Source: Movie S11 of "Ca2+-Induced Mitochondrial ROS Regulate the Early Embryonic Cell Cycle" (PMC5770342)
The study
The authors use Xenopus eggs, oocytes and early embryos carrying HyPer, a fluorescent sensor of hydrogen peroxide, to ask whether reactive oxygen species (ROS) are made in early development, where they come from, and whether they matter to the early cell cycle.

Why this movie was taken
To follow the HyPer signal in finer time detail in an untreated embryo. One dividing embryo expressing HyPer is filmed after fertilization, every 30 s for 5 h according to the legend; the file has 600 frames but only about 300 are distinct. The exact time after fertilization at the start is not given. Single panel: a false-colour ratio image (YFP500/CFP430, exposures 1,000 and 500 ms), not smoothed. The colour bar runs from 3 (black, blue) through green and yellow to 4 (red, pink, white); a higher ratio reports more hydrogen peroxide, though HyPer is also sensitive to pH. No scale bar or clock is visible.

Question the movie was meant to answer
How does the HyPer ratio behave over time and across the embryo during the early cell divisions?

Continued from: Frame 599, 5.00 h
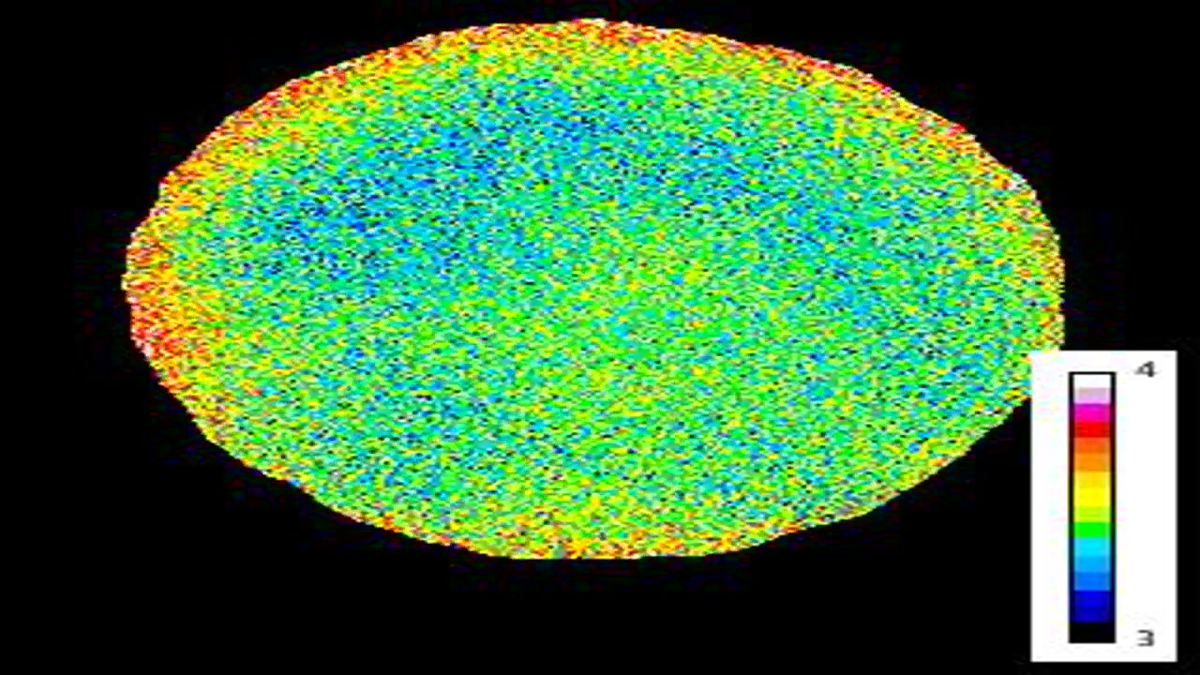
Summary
The *Xenopus* embryo cleaves using maternal stores, and its HyPer ratio reports the balance between peroxide production and removal, with pH as a possible contributor. The embryo starts without a visible furrow, its interior near 3.7, then falls to about 3.2 by 0.30 h. What is probably the first cleavage furrow notches the margin at 0.33–0.36 h, and HyPer recovers as it ingresses. Falls and recoveries then repeat, with about ten lows by 5.00 h, about 29–31 minutes apart at first and 32–35 minutes late in the movie. After a first peak near 3.55, interior peaks stay near 3.5. Interior lows average about 3.2 until about 2.5 h, then climb to nearly 3.4, so the embryo-wide swing shrinks to less than half in the last cycles. The margin's HyPer usually reaches its low about 2–6 minutes before the local notch appears; late divisions are harder to see because smaller cells barely notch the margin. Falls and recoveries generally start on the presumed animal side and reach the vegetal side minutes later, a lag that widens after about 3.9 h. From about 2.3 h, separate blastomeres show their own timing. Cdk1 probably paces this by altering mitochondrial peroxide or pH, but neither Cdk1 nor mitochondria were observed.

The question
The embryo's HyPer ratio oscillates roughly every half hour, in step with the visible cleavages, and crosses the embryo as a phase lag. The movie answers this clearly for the ratio, but only partly for peroxide. At 1.02, 1.96 and 3.01 h, the presumed animal side has recovered while vegetal cytoplasm remains near 3.2–3.3; at 5.00 h, the animal-side interior is lowest again. The falls around 0.30, 0.82, 1.30 and 1.81 h, each followed by recovery, establish the repetition. The late loss of swing is probably partly desynchrony, since the mean shrinks before the single regions do, but each cell's own swing was not resolved. The rim usually reads highest, though edge optics may inflate it. One embryo without a pH control cannot identify peroxide as the cause, its source, or its importance to division.

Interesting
1. Neighbouring blastomeres can hold different HyPer states: at 2.88 h one flank region reads about 3.5 beside a neighbour near 3.2. The wave may therefore reflect staggered cell clocks, not spreading peroxide; in other work, warm and cold halves of a *Xenopus* embryo keep their own rhythms (PMC10978805). I am fairly confident of the step, less of its cause. Imaging HyPer with a Cdk1 sensor and a membrane marker, then separating blastomeres, would test it.

2. The rim often rises while cytoplasm inward of it is still low, and the vegetal furrow at 2.53 h forms before its cell's interior recovers. The embryo is opaque, so this is probably a difference across the surface rather than with depth: the late zone may lie near the vegetal pole, in a tilted view. Confidence is moderate for the timing but low for the cause, given edge optics. Filming the same embryo from the animal, vegetal and lateral sides with HyPer and pH-matched SypHer would help.

3. A flank region that leads around 2.88 h apparently leads again near 3.4 and 3.9 h, so daughters may inherit clock phase. Confidence is low to moderate, because lineages were not traced. Lineage labelling, with local warming or cooling to shift one blastomere's phase, would show whether its descendants keep the offset.

